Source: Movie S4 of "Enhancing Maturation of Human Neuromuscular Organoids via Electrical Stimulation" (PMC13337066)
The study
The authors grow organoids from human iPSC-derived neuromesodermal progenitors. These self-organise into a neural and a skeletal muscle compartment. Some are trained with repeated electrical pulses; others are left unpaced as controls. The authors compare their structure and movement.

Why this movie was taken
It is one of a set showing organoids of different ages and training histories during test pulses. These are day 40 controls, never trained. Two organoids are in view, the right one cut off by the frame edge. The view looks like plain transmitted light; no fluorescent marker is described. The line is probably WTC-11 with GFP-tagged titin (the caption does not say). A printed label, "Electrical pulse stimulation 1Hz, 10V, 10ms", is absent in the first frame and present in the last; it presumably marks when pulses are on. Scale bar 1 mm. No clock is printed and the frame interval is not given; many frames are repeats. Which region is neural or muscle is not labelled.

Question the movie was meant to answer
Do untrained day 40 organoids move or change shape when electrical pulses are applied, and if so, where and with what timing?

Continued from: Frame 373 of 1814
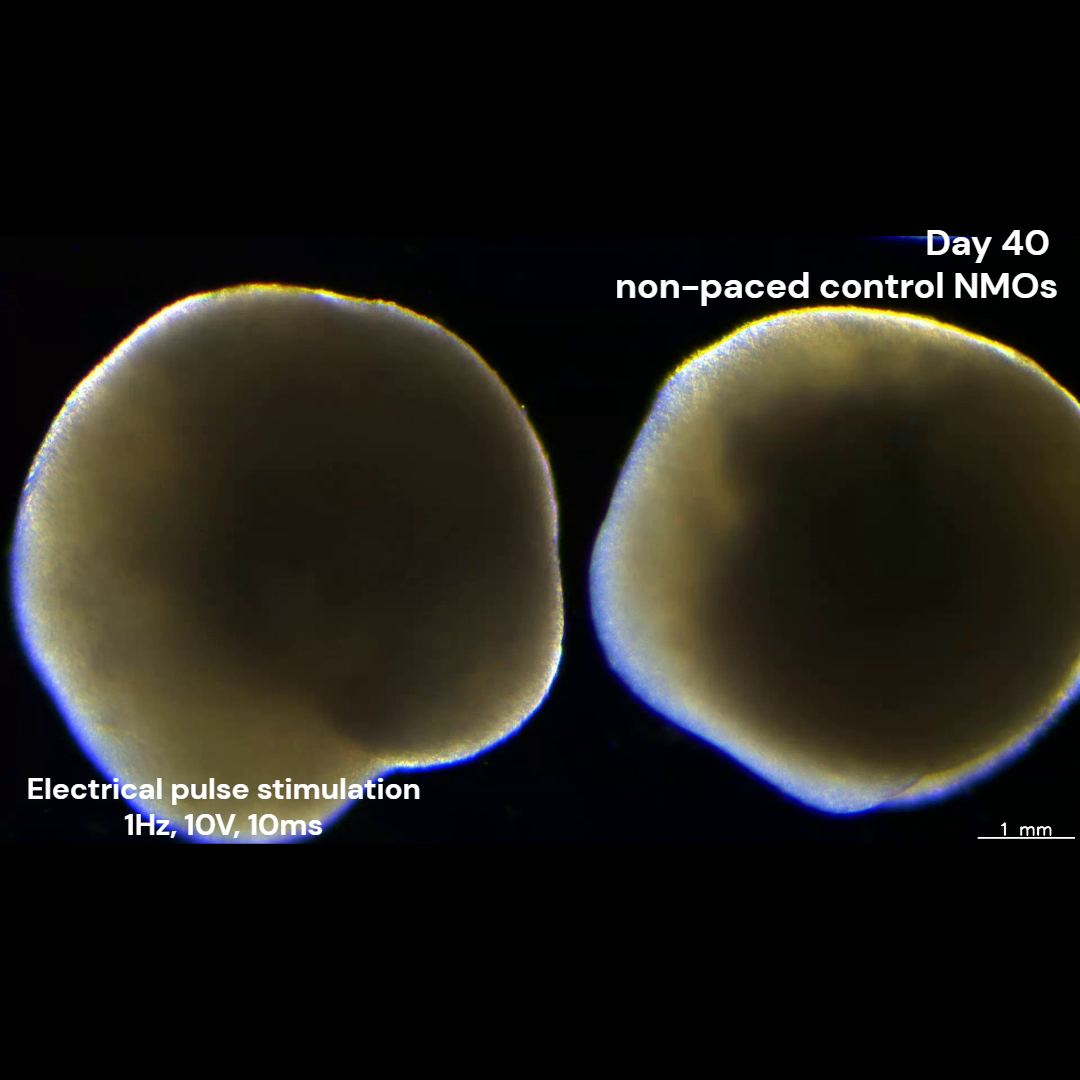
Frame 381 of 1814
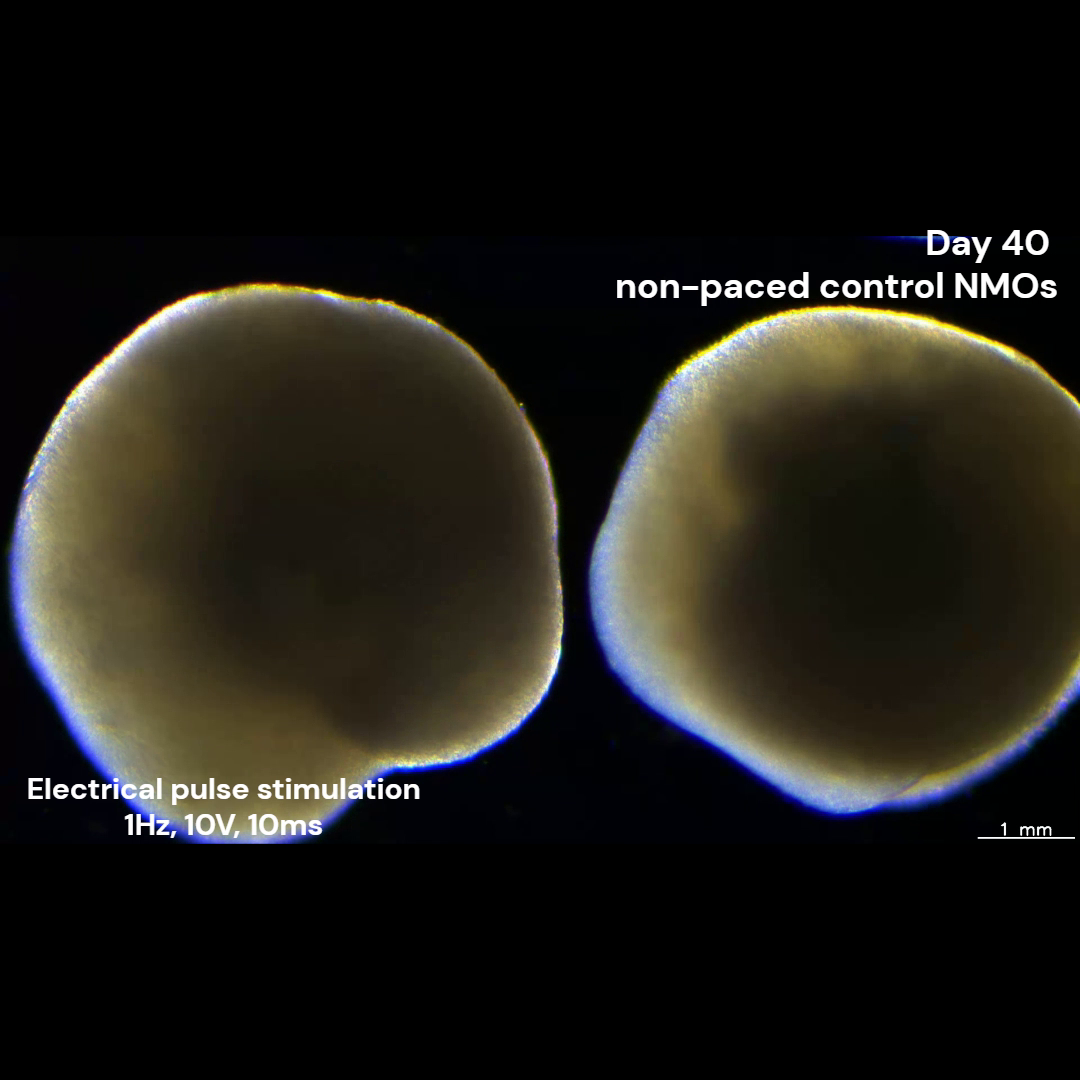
Both organoids make a second pull. In the fully visible organoid the notch-side edge of the dense tissue rises again by about 12 µm and peaks near frame 381, some 28 frames after the first peak, while the outer translucent flank edges out by a few micrometres. The cut-off organoid moves at the same moment, its lower facing flank going outward by about 4 µm as the tissue turns slightly.

A second pull after a partial recoil weakens a single passive settling as the whole explanation and supports a response that repeats with the pulses. If the pulses arrive at 1 Hz and the movie plays in real time at about 30 frames per second, one pulse every 30 frames would be expected, close to this spacing. The pull starts before the first has fully relaxed, so it builds on a displaced baseline. Two cycles are few, and shared timing in two tissues could come from muscle excited in each, or from one pushing the medium and moving the other.

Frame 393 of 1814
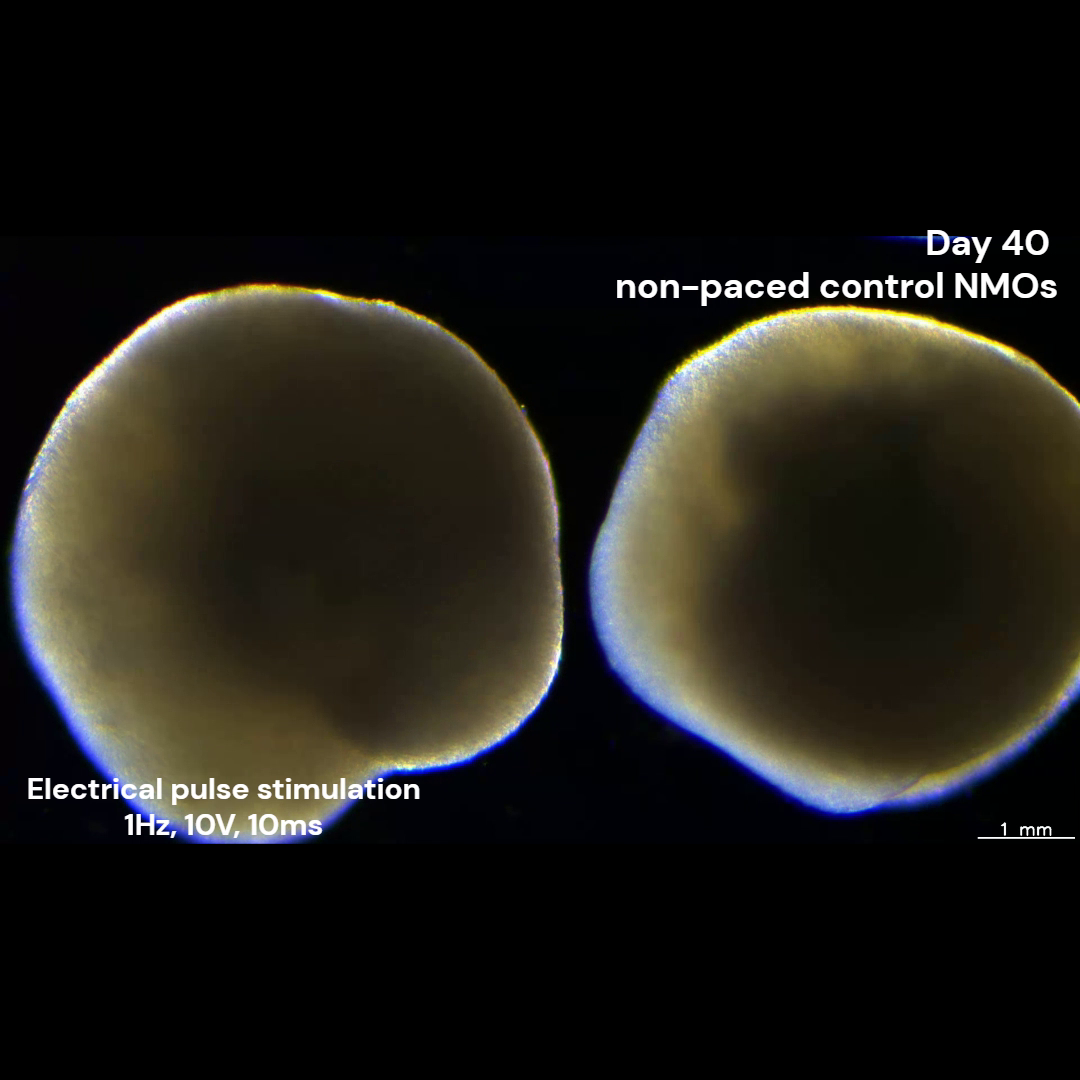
Both organoids recoil from the second pull. In the fully visible one the notch-side edge of the dense tissue drops by about 17 µm, and the outer translucent flank and the flank facing the neighbour each return by about 6 to 7 µm. The cut-off organoid's lower facing flank returns by about 5 µm over the same frames. The recoil of the notch-side edge is far larger than the jitter seen at rest, which stayed below a micrometre or so.

Pull and recoil have now followed each other twice, so the displacement behaves like a rhythmic response with elastic return and less like one-way creep or steady contracture. Calcium reuptake and detachment of cross-bridges, followed by spring-back of the stretched matrix, would produce this sequence. The largest movement stays beside the notch, which makes the dense tissue there the best candidate for the contracting part, although a pull elsewhere could tip this free edge the most. The baseline remains displaced, so something also holds the organoid away from its resting position.

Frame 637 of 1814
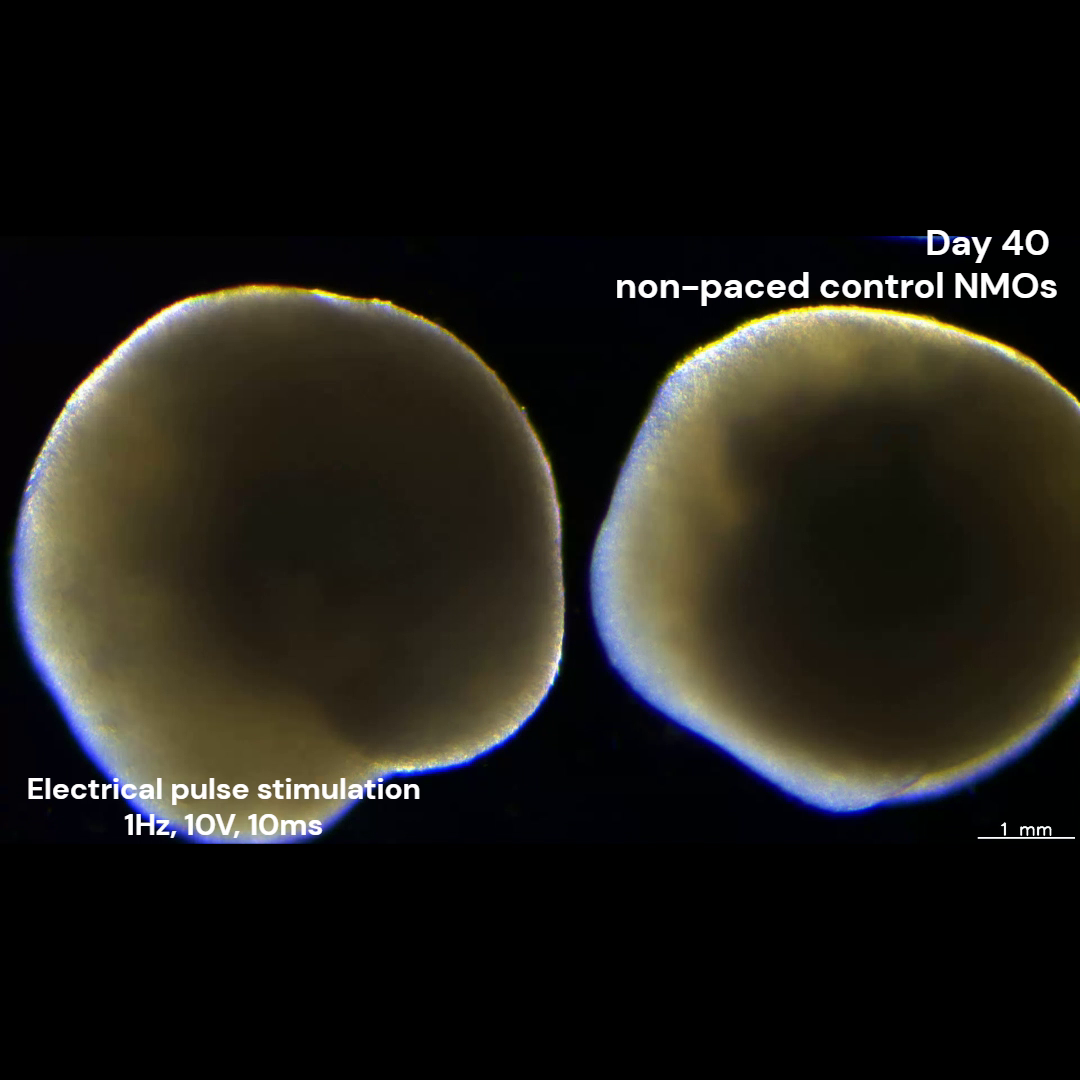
The fully visible organoid keeps beating, about eight more times since the last note, one pull every 30 frames or so. The notch-side edge of the dense tissue swings by 15 to 25 µm in the first of these cycles and only about 4 µm in the last. The cut-off organoid beats in step at the same spacing, with rim swings of about 3 µm and movement in a different direction. A regular rhythm absent before the label is the strongest sign so far that these untrained tissues follow the pulses.

The displaced baseline also recovers. The outer translucent flank has come back from about 34 to 17 µm off rest, the notch-side edge from about 41 to 22 µm, and the facing flank is nearly home. Residual tension draining away, or the organoid sliding back, would fit.

The shrinking beat could mean transmitter depletion, receptor desensitisation, fatigue of immature fibres, electrode polarisation, or a body that has settled into a more stable seat. Movement alone cannot separate these, nor show whether the pulses fire motor axons or the fibres directly. Fluid pushed by another source remains an alternative, though the change of shape at onset favours contracting tissue.

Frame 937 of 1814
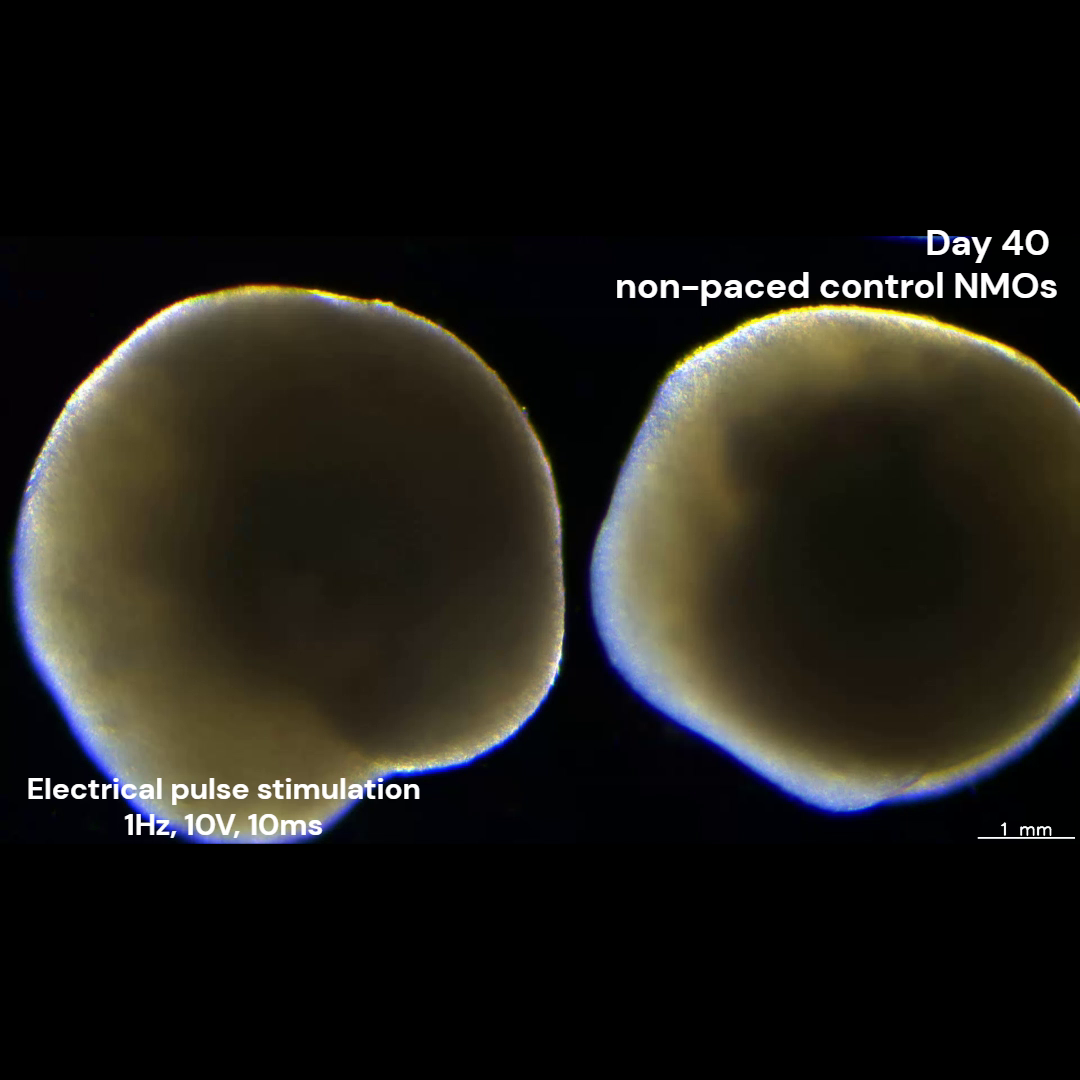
Both untrained organoids go on beating through about ten more pulses' worth of frames, at the same spacing of about 30 frames. The swing is now very small: about 3 to 7 µm at the notch-side edge of the dense tissue in the fully visible organoid, and about 2 µm around the rim of the cut-off one. That is less than 0.1% of the tissue's width, so the outline looks still from frame to frame although the rhythm is intact.

The decline has slowed. After the steep early fall the beat is approaching a low, steady size, as expected if a store such as readily released transmitter or releasable calcium has run down to a balance between use and refilling. A mechanical reason, with the organoid resting in a firmer position, would look the same. The baseline creeps back toward rest by only a few micrometres.

There is no growing tension, swelling or shedding, so the pulses cause no gross damage or calcium-driven contracture that I can see. The two organoids keep the same timing while moving in different directions, which fits a common electrical driver, though mechanical coupling through the medium is still possible.

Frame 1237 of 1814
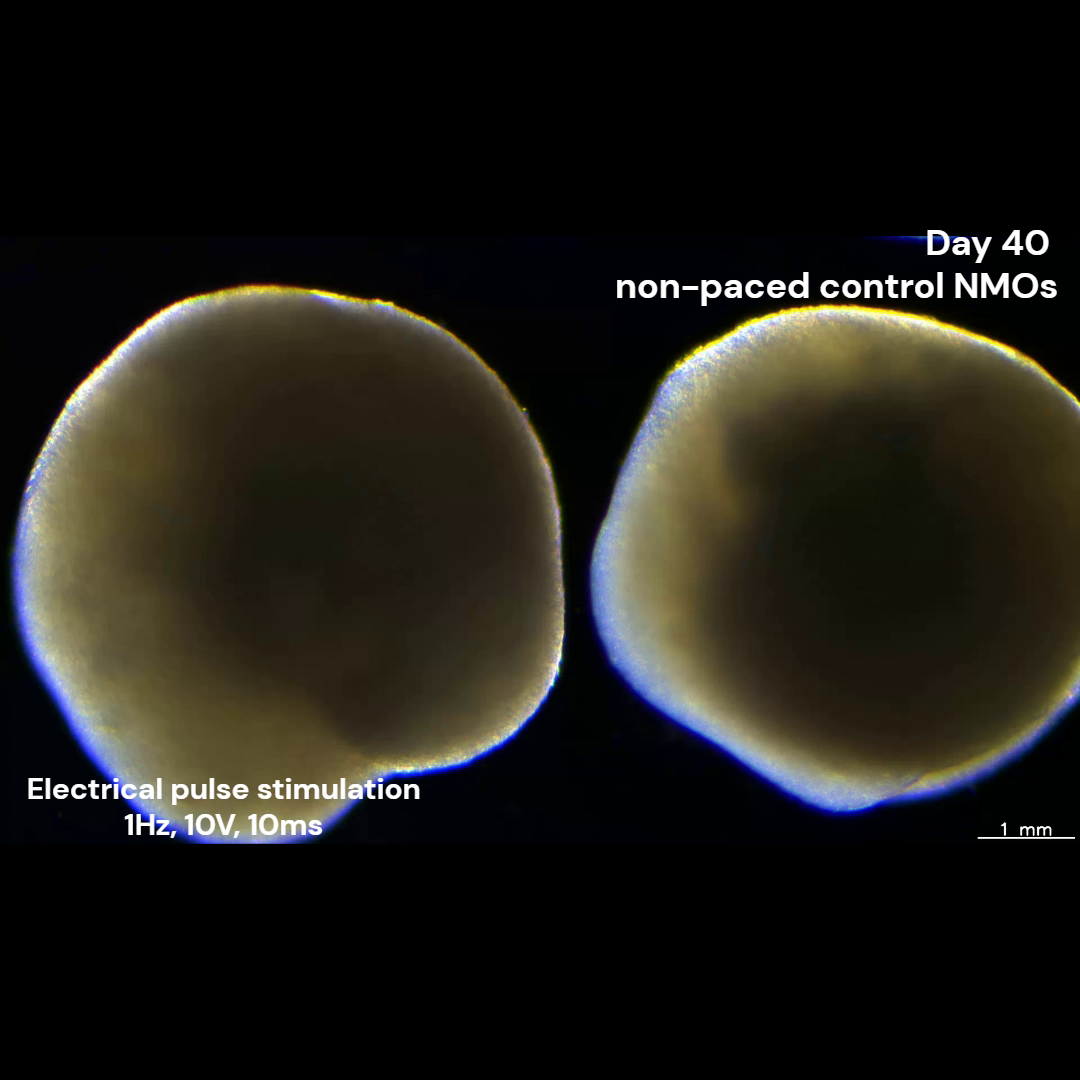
The fully visible organoid makes one slow, local shape change on top of its small beat. From about frame 940 the notch-side edge of its dense tissue moves outward by about 15 µm while the flank facing the neighbour draws in by about 12 µm. The notch-side edge is back in place by about frame 980 and the facing flank follows more slowly. The upper rim stays put and the outer translucent flank moves only a few micrometres, so this belongs to the dense part. It outlasts one beat and has no match in the cut-off organoid, so it is probably not a simple reply to one pulse. A bout of spontaneous contraction in part of the muscle could do it, as could the dense body shifting on its support.

The regular rhythm continues through the rest of the stretch, still one pull every 30 frames. It swings the notch-side edge by about 3 to 4 µm and the cut-off organoid's rim by about 1.6 µm, in step. The beat is neither recruited upward, as facilitation or rising calcium might do, nor lost. Excitable tissue therefore seems to keep answering after dozens of pulses, but with little useful force. Sparse, poorly aligned or immature sarcomeres working against a large passive mass would explain that.

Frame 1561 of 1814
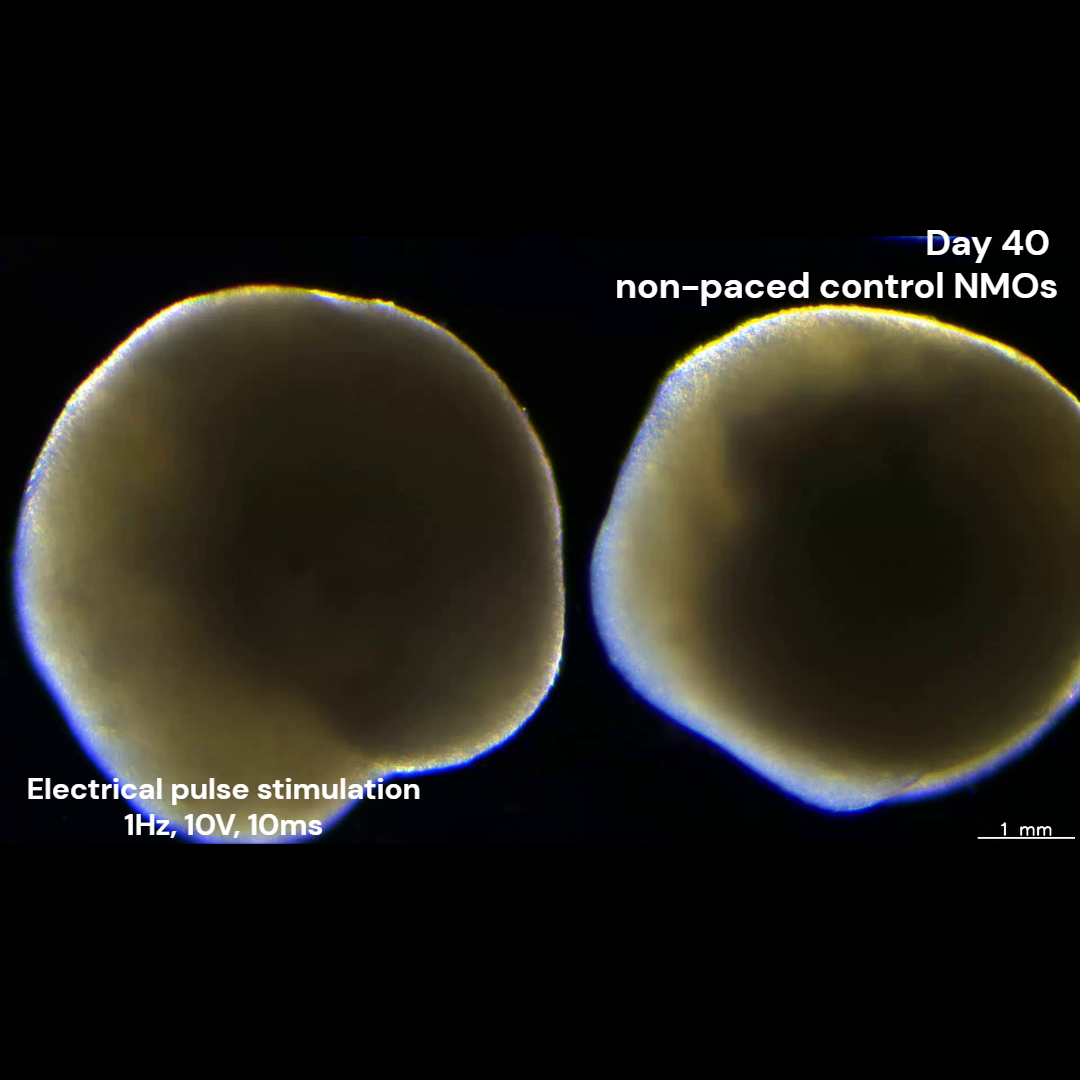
Both untrained organoids still follow the same rhythm through this stretch, pulling once every 30 frames or so. At the notch-side edge of the fully visible organoid's dense tissue the swing is about 2 to 5 µm, averaging 3 µm, little changed from the last stretch. The cut-off organoid's rim moves by about 1.5 µm in step with it. Both are far below what shows in a single frame, so the outlines look fixed.

The beat has now held nearly level after its early decline, which argues against fibres failing progressively under this train. At 1 Hz there is ample time between pulses for calcium reuptake and repolarisation, so a low but sustained response is reasonable. The size of the beat says little about excitation itself: many fibres could depolarise and release calcium yet pull weakly, or in different directions, and hardly move a tissue millimetres across. A calcium or voltage signal would be needed to separate poor excitation from good excitation with little useful force.

No rise in resting tension, swelling or shedding appears. The same beat timing in both tissues continues to point to the pulses as its driver, without showing whether nerve or muscle membrane responds first.

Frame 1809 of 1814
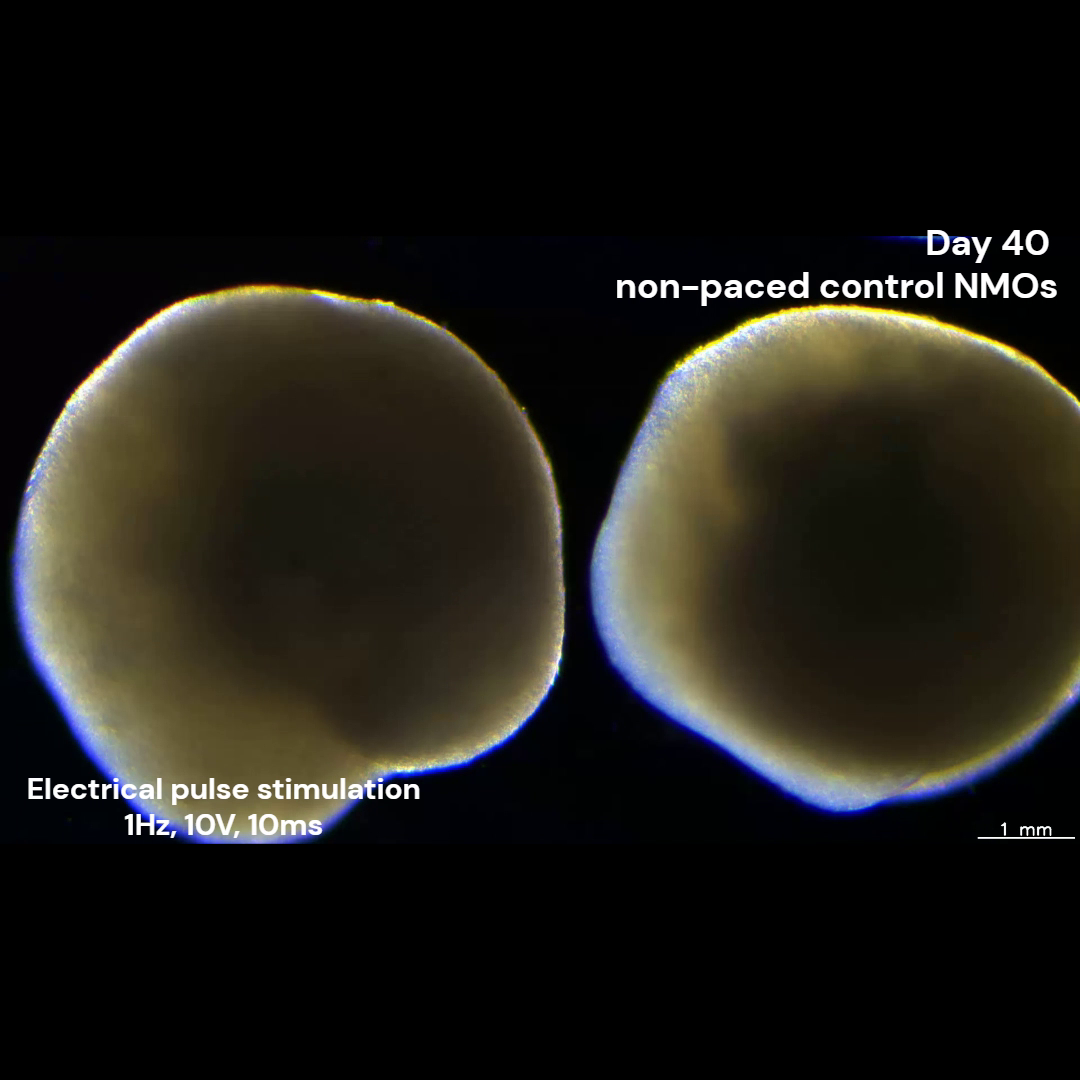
Both untrained organoids are still beating at the end of the stimulated record. Pulls continue about every 30 frames, with swings of roughly 1.5 to 3 µm at the notch-side edge of the fully visible organoid's dense tissue and about 1 µm around the rim of the cut-off one. The outer translucent flank remains about 10 µm and the notch-side edge about 20 µm from their resting positions, so the tissue has not fully returned after the first strong pulls.

These day 40 tissues therefore do respond mechanically, in time with a regular driver, but after the first few pulses the response is tiny against a body more than 5 mm wide. A contractile system that is present but weak fits best: few or poorly aligned fibres, immature sarcomeres, or a large passive mass to carry. A 10 ms pulse could in principle excite fibres directly, so the beat does not show that neuromuscular junctions work. The early loss of force may be synaptic, muscular, electrical at the electrode or mechanical. This movie alone cannot show whether training would give larger or better sustained beats, and it does not identify which compartment contracts.

